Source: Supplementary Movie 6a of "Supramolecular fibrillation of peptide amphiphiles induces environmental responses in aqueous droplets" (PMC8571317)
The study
A cell-free synthetic system. The authors trap a non-assembling peptide precursor (PC8) inside water microdroplets in dodecane oil, stabilised with the surfactant Span 80. Octanal (T8), added to the oil, reacts with PC8 to give an anionic peptide amphiphile designed to assemble into fibres. They ask what this reaction does to the droplets and their surroundings.

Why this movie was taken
It belongs to a set in which the reaction is run with exogenous fluorescent dyes of different charge; here the dye is cationic Rhodamine 6G (10 µM, given relative to the water phase). Single panel, epifluorescence, red channel only: red reports Rhodamine 6G. Thioflavin T, the fibre stain, is not shown in this movie. T8 is the trigger; its exact time of addition relative to the first frame is not stated. Playback is 60x real time at 2 frames per second, so about 30 s between frames and about 13 min in total. Scale bar 100 µm.

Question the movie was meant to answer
How are the dye signal and the droplets distributed over time during the reaction, and does either change?

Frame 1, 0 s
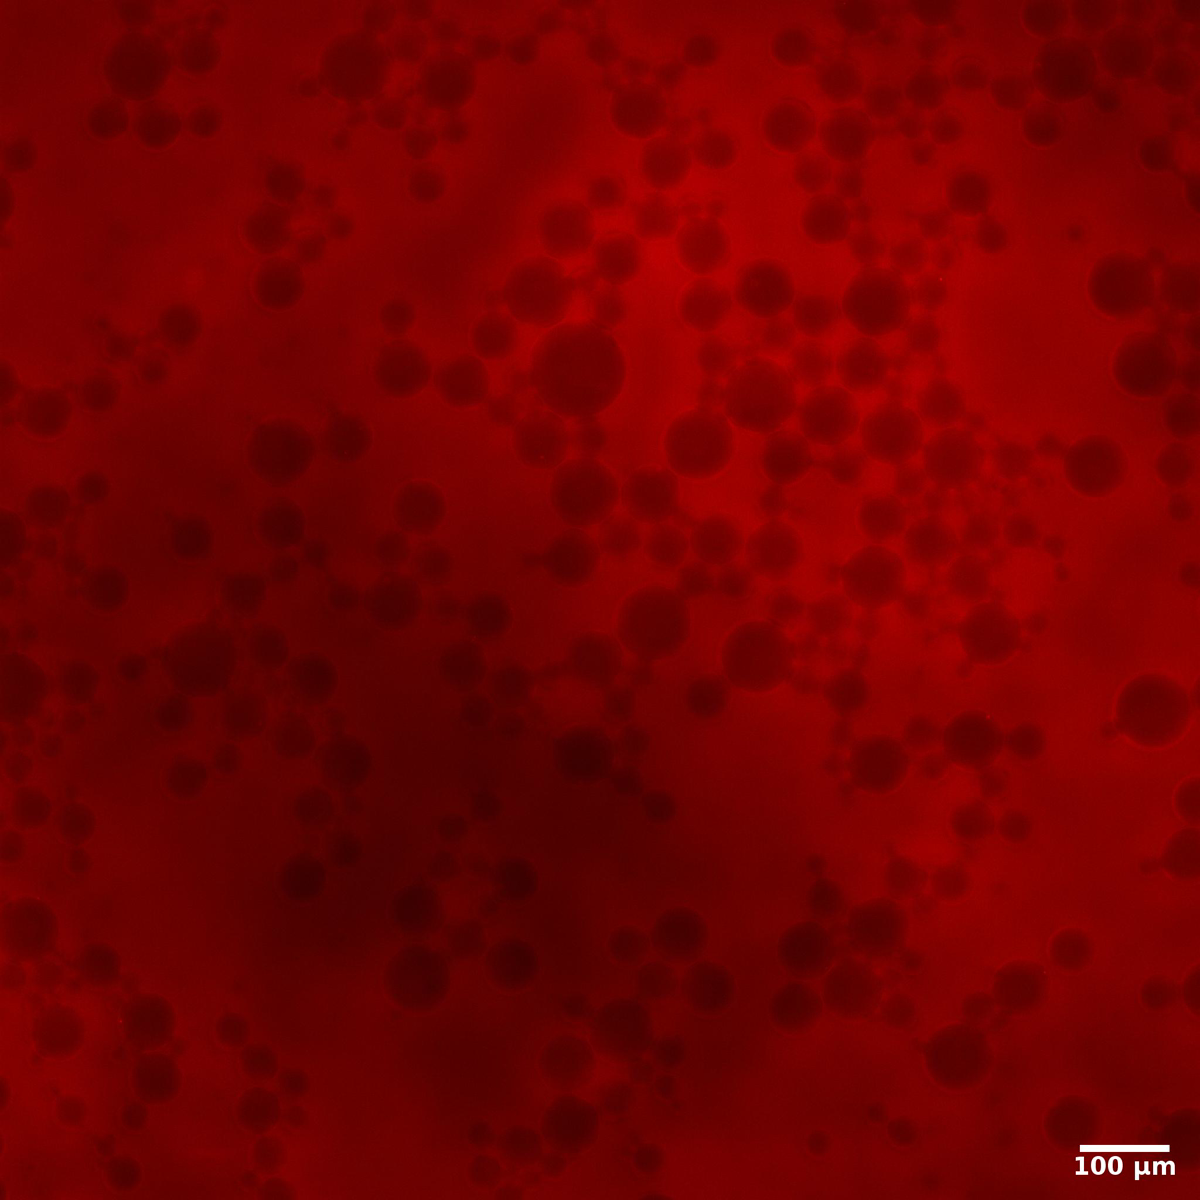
This is a cell-free emulsion: Span 80 coats water droplets that hold the peptide precursor PC8 in dodecane. PC8 does not assemble by itself. Octanal (T8) arrives through the oil and should meet PC8 at or just inside each droplet's interface, where their reaction gives an anionic amphiphile with an oily tail that is designed to stack into fibres. Rhodamine 6G is cationic, so it could bind these negatively charged assemblies electrostatically and follow them. The experiment asks whether the reaction changes where the dye resides and whether the droplets stay intact.

The droplets are round, from roughly 15 to 100 µm across, and many touch in clusters without visibly merging, so the surfactant film is holding. Rhodamine 6G signal is lower in the droplets than in the surrounding phase, where it is diffuse and uneven, strongest around a dense cluster. Although the dye was dosed relative to the water, its signal is therefore already largely outside. Span 80 reverse micelles may carry this lipophilic cation into the oil, or the reaction may already have begun, since the time of T8 addition is unknown. Quenching in the water could exaggerate the contrast. No fibres are resolved, and without Thioflavin T their presence cannot be judged.

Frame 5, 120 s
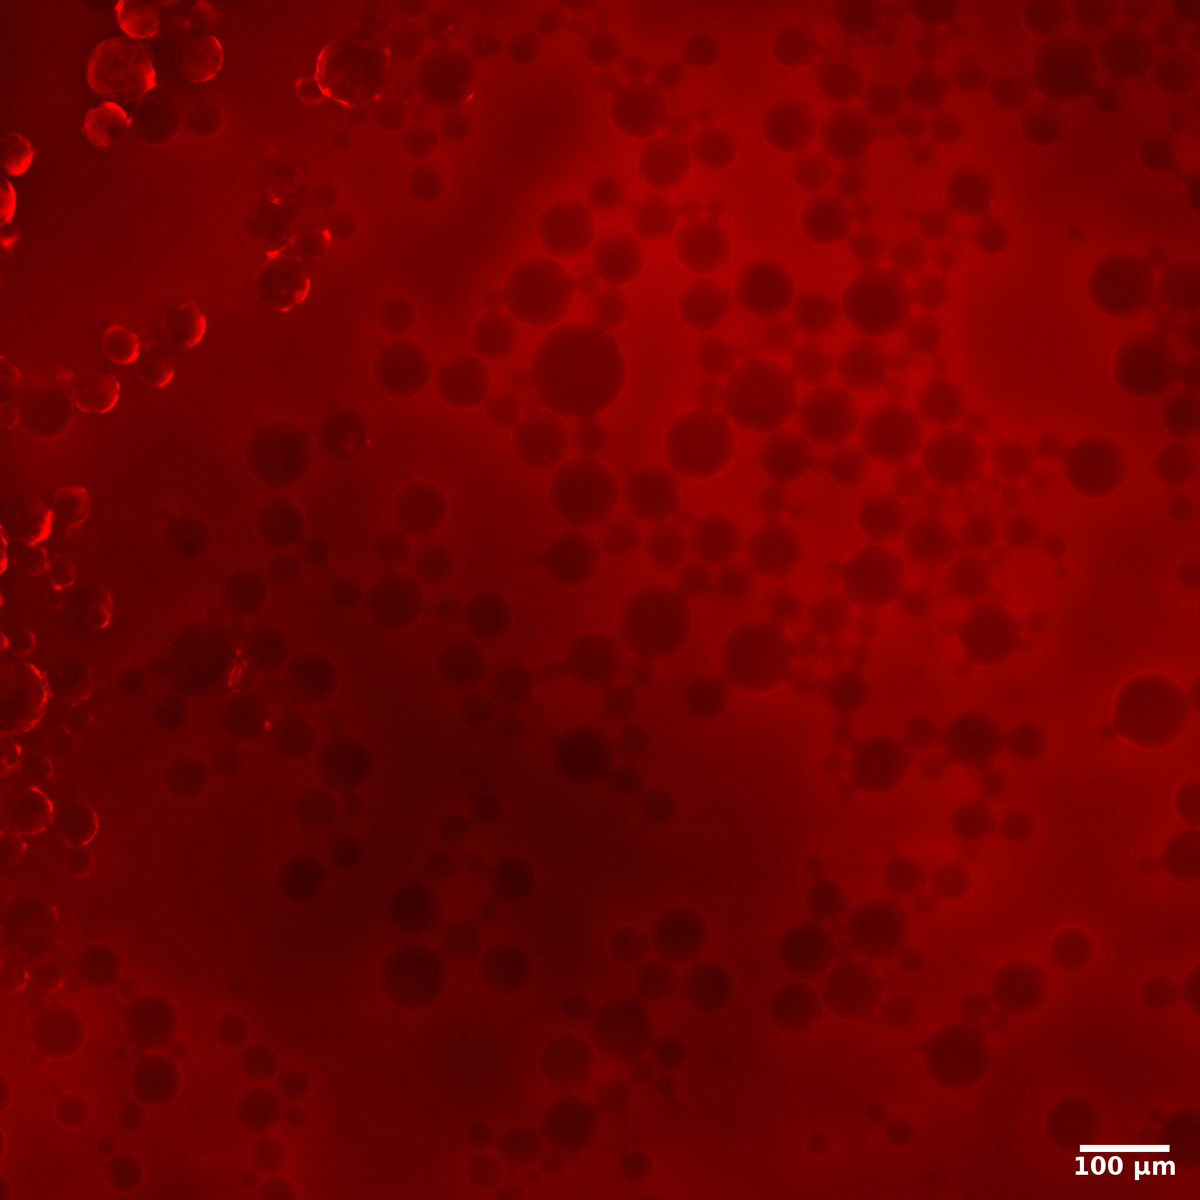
The reaction has probably now reached this field, and Rhodamine 6G is collecting on the droplet surfaces. Until 30 s the droplets were essentially unchanged. At 60 s the first small bright spots appeared on a few droplets at one edge, by 90 s several there carried patches, and by 120 s rims and crescents had spread roughly 300 µm further, while droplets deeper in stayed dark. That spreading front fits T8 travelling through the oil and converting PC8 at each interface it meets, with the anionic product binding the cationic dye. The oil around the brightened droplets has dimmed more than the oil ahead (about 20% against 6%), so they probably draw dye from it. Most crescents lie on the leading side, facing oil the front has not yet reached, perhaps because dye remains plentiful there, or because interfacial flow sweeps product to that side.

The droplets keep their outlines without clear merging. Whether the patches are fibres cannot be told from this dye. The late onset weakens my earlier suggestion that reaction had already moved dye outside; partitioning into the oil is likelier.

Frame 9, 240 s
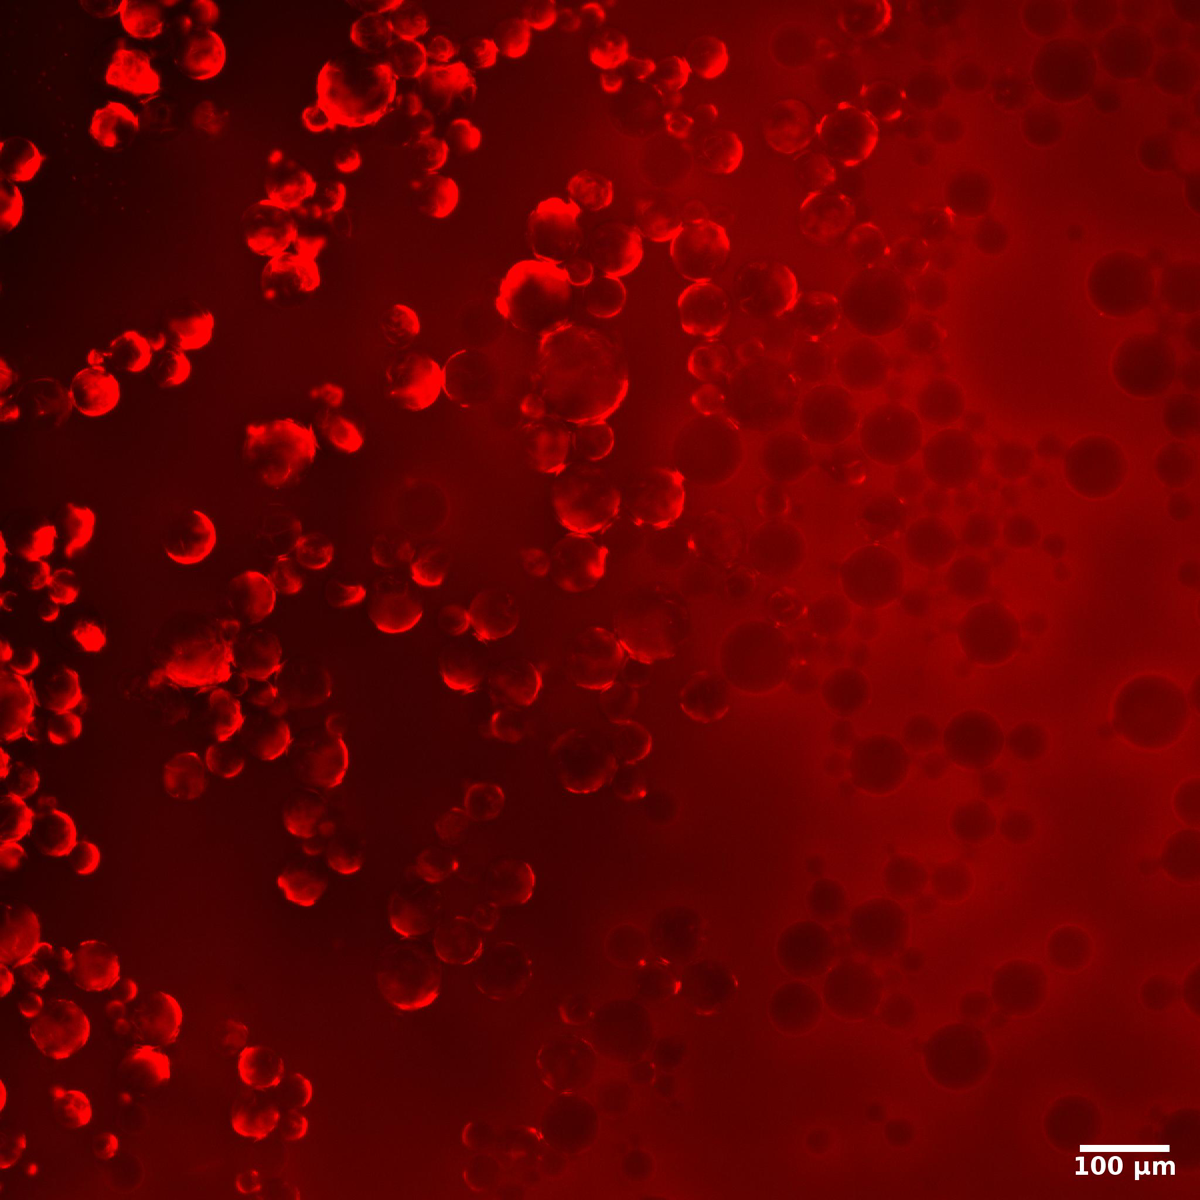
The reaction front has now crossed more than half the field, advancing about 500 to 600 µm in two minutes. Each interface it reaches begins to capture Rhodamine 6G in patches or rims. Droplets reached earlier then go on loading, their crescents thickening into broad caps. The oil behind the front darkens sharply, to about a quarter of its starting signal near the edge reached first, while oil ahead loses only some 15%. This strengthens the view that dye moves from oil onto droplets; the slow loss ahead may be bleaching, which would not follow the front. The pace suits small-molecule T8 spreading by diffusion, perhaps aided by flow.

Several early reactors now look lumpy or angular, but much of that shape belongs to the dye-loaded material: where the faint remaining outline can be seen, the droplet beneath is still mostly round. The unloaded part fades from view as the oil around it loses contrast. Dye-binding product therefore seems to gather into cohesive masses on one side of a droplet, as a gel or fibre mat would, though fibres remain unresolved. About two thirds of caps still lie on the leading side, fewer than earlier, weakening the idea that dye supply from ahead of the front alone sets their place. A few droplets behind the front remain dark, so response is uneven.

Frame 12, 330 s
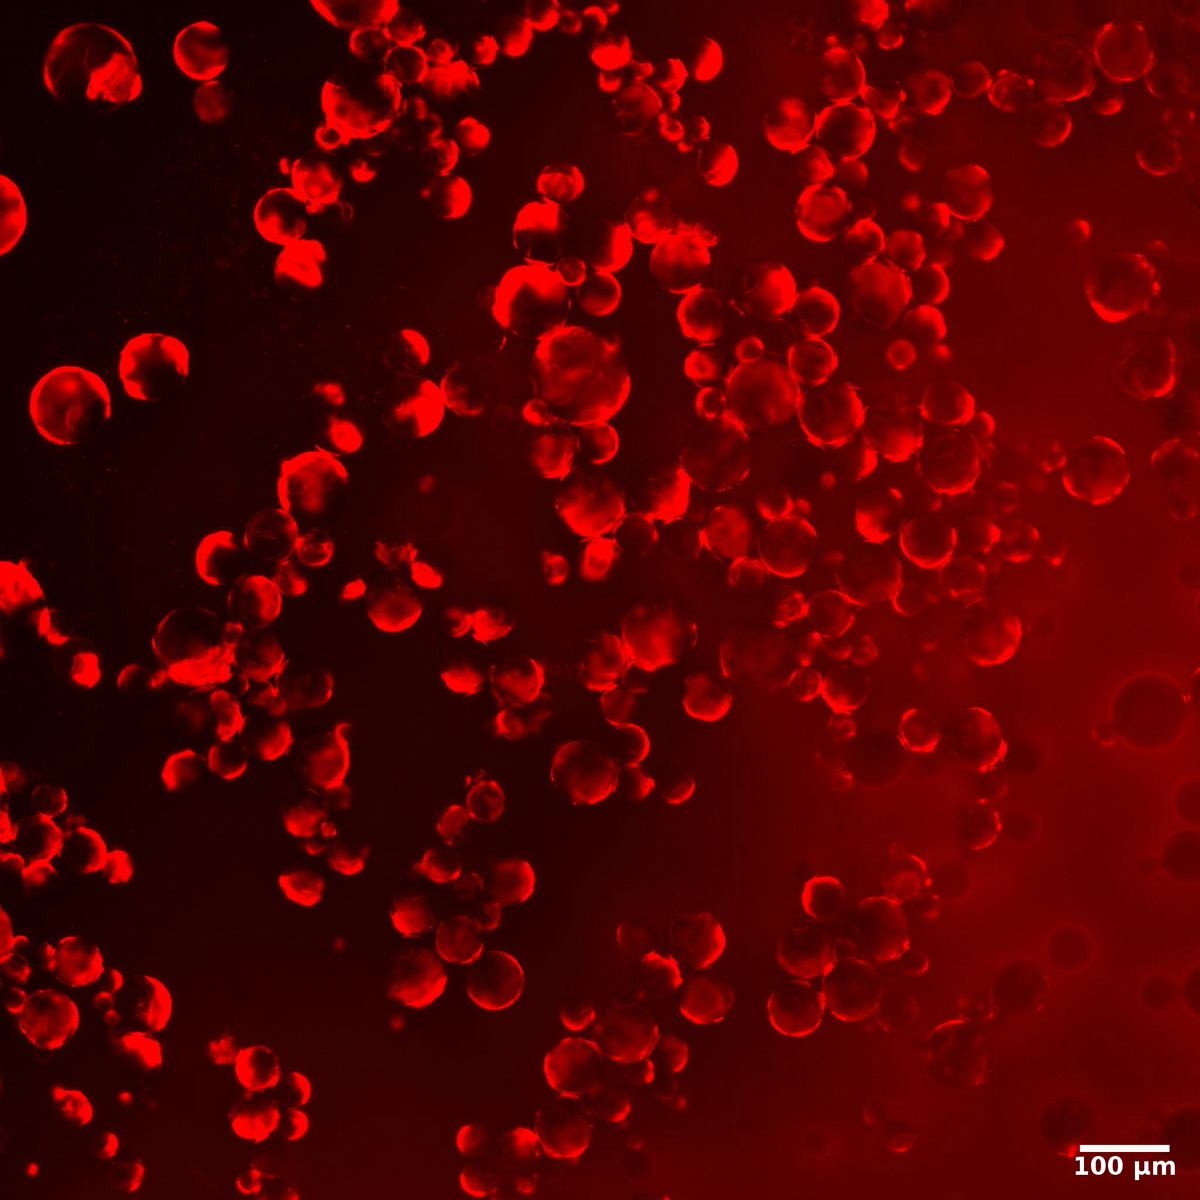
Behind the front, droplets have begun to coalesce. In the region reached first, a cluster becomes one droplet about 110 µm across by 330 s, and a chain of small neighbours becomes three droplets by 300 s and two by 330 s, each about 80 to 90 µm across and round again. The Span 80 film therefore no longer prevents fusion everywhere, so my account of droplets simply staying intact needs correcting. The anionic product is probably displacing surfactant or leaving it patchy. Fusion also reduces interface area, which may crowd product into the thick Rhodamine 6G caps that persist. The largest merged droplet holds a lumpy, bright mass within a smooth round outline, so the product there is a cohesive body carried through fusion. Thin thread-like strands cross that droplet and one of the merged chain droplets; they are probably product fibres or folds in a product film, which this dye alone cannot distinguish. Some neighbours shift by tens of micrometres, perhaps pulled by interfacial flows or capillary attraction. Elsewhere, most clusters stay separate.

Meanwhile the front covers roughly another 400 to 500 µm, reaching the far side above while some droplets below stay dark. Oil behind it keeps losing dye. Faint specks in this depleted oil might be shed product or tiny droplets, but cannot be identified here.

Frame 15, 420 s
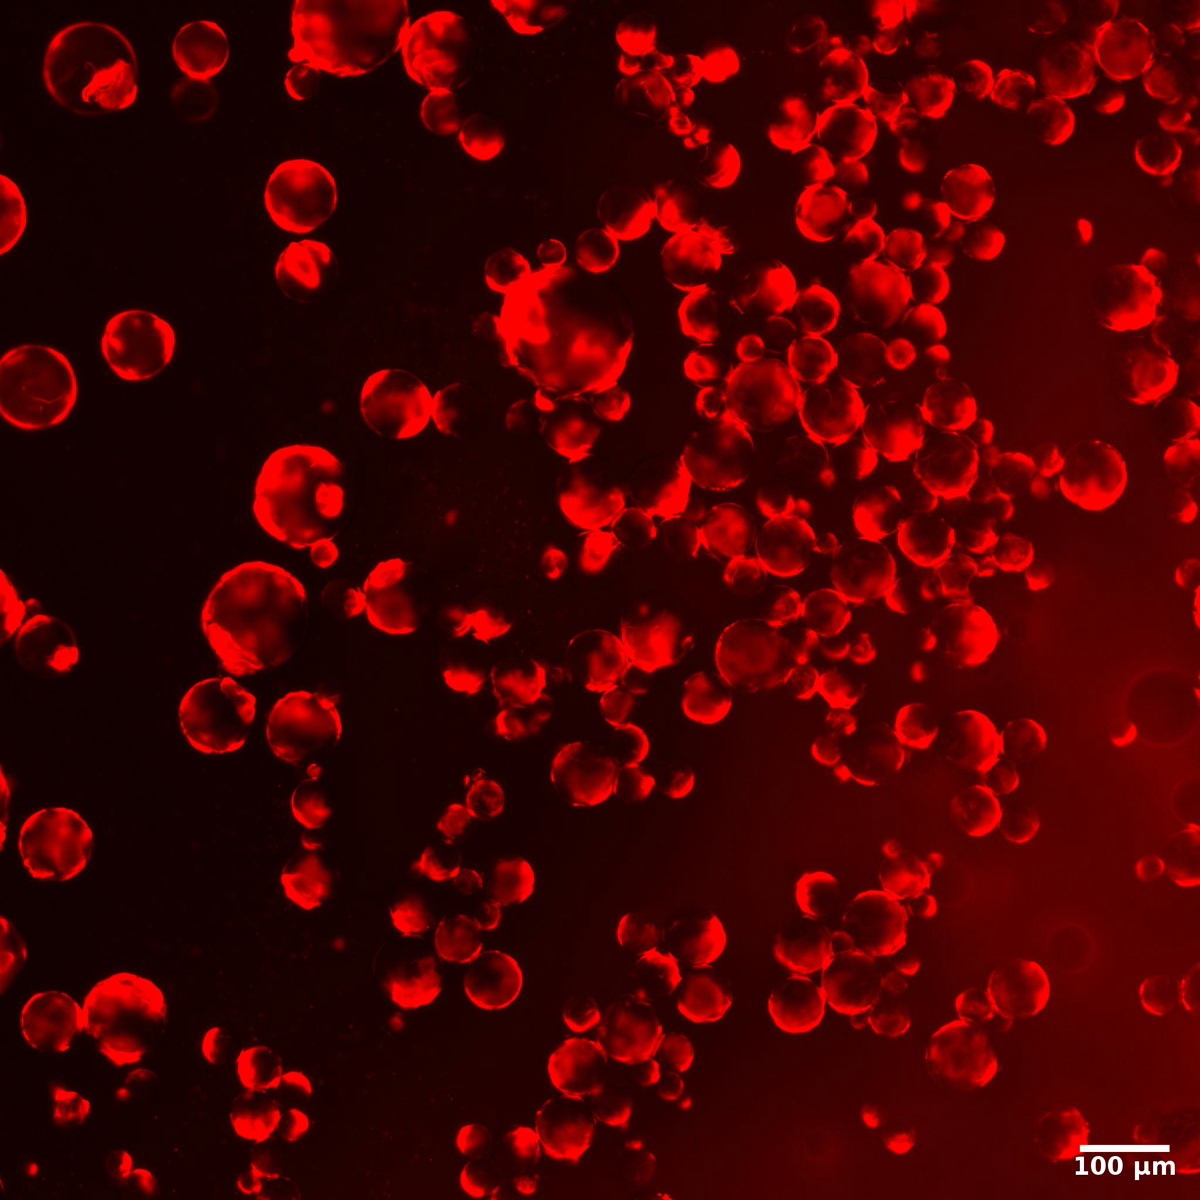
Coalescence is now spreading through the emulsion in the reaction front's wake. Touching clusters in the early-reacted region fuse first, giving droplets about 90 to 125 µm across by 360 to 390 s. By 420 s fusion reaches the centre, where several neighbours have become one droplet roughly 145 µm wide, about 220 s after the front passed there. The dense packs reached later stay mostly separate despite close contact, so contact alone is not enough. Probably enough anionic product must first build up to weaken the Span 80 film.

Most mergers finish and largely round up between frames, so the interiors remain fluid and the product layer does not usually stop fusion once it starts. Rhodamine 6G stays patchy on the merged surfaces and one droplet keeps a compact bright lump, suggesting cohesive, dye-binding aggregates gathered as area is lost. A few neighbours stay joined by dye-rich material without fusing, so the same product may also glue droplets together.

The front meanwhile reaches most far-side droplets, which gain caps as their oil dims; a few remain dark.

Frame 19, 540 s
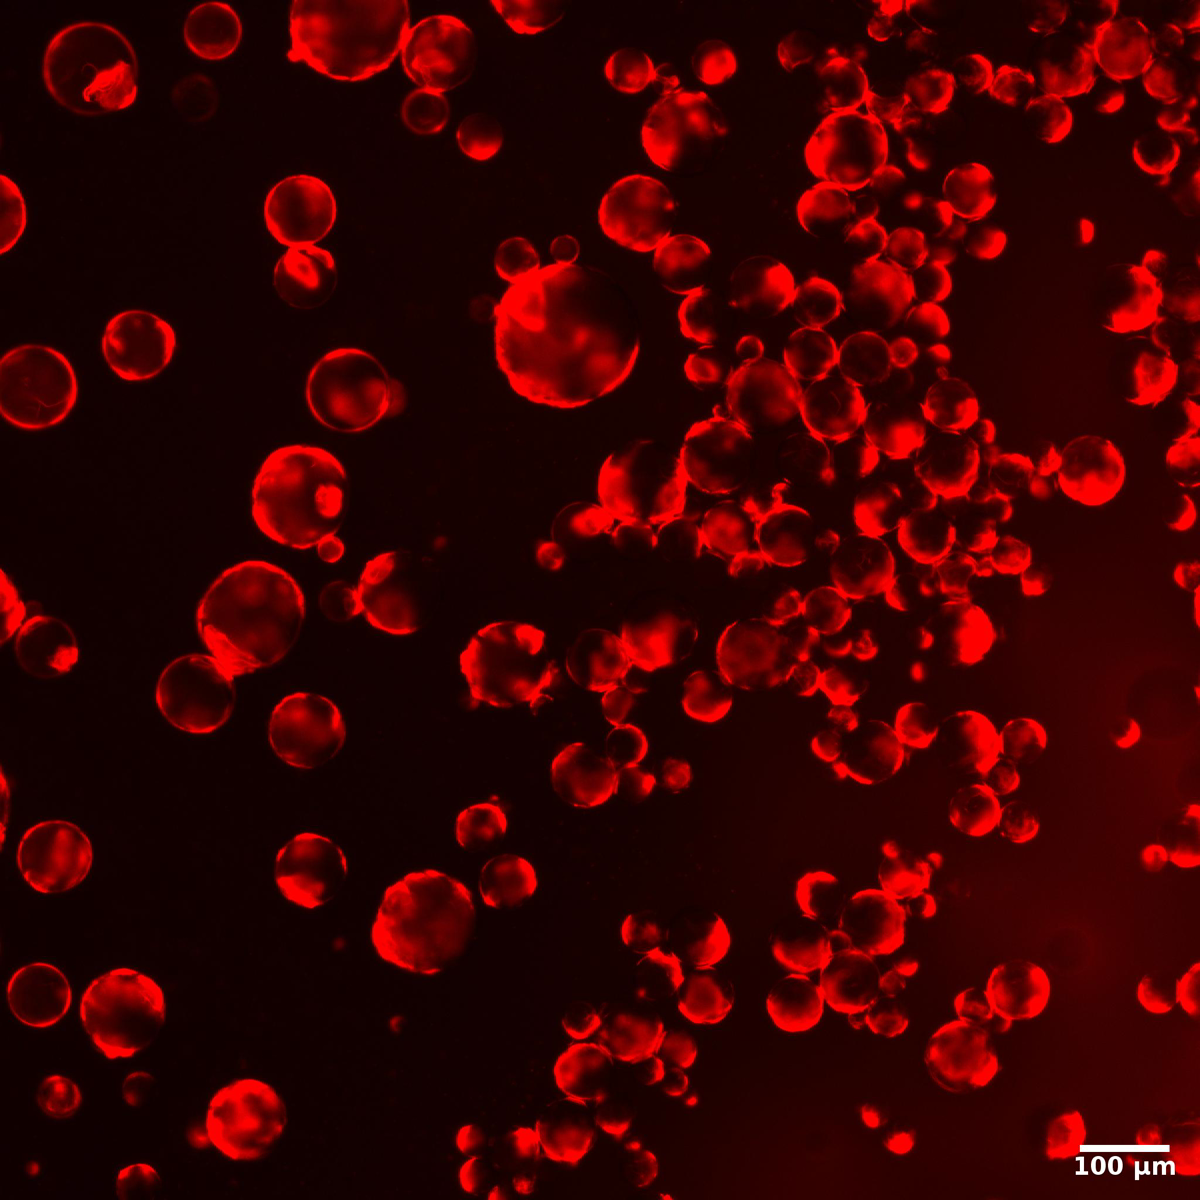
Coalescence is now the main process, and it still proceeds cluster by cluster from the early-reacted side. One cluster there has fused by 450 s and another by 480 s. Both are lumpy at first, with small neighbours still attached, and nearly round by 510 to 540 s, at about 85 and 115 µm across. The large central droplet takes in its lower neighbours by 480 s and reaches roughly 160 µm. Clean water droplets in oil would round up in well under a second, so this lag could mean product stiffens the interface enough to slow relaxation, although successive mergers between frames explain it as well.

The region reached first has meanwhile gone quiet: almost nothing fuses or moves there after about 390 s. Some of its touching pairs stay unfused, held at a dye-rich contact, so longer exposure does not make every film fail; a thick product layer may instead lock such contacts. Two small droplets also stay attached to the large central one, and the dense late-reacting pack fuses mainly at its edge.

Several early reactors become smoother, with Rhodamine 6G in more even rims, so product or dye probably redistributes over their surfaces. Compact lumps in two others persist almost unchanged, consistent with cohesive aggregates. The far-side oil keeps dimming as its dye is depleted, probably onto droplets.

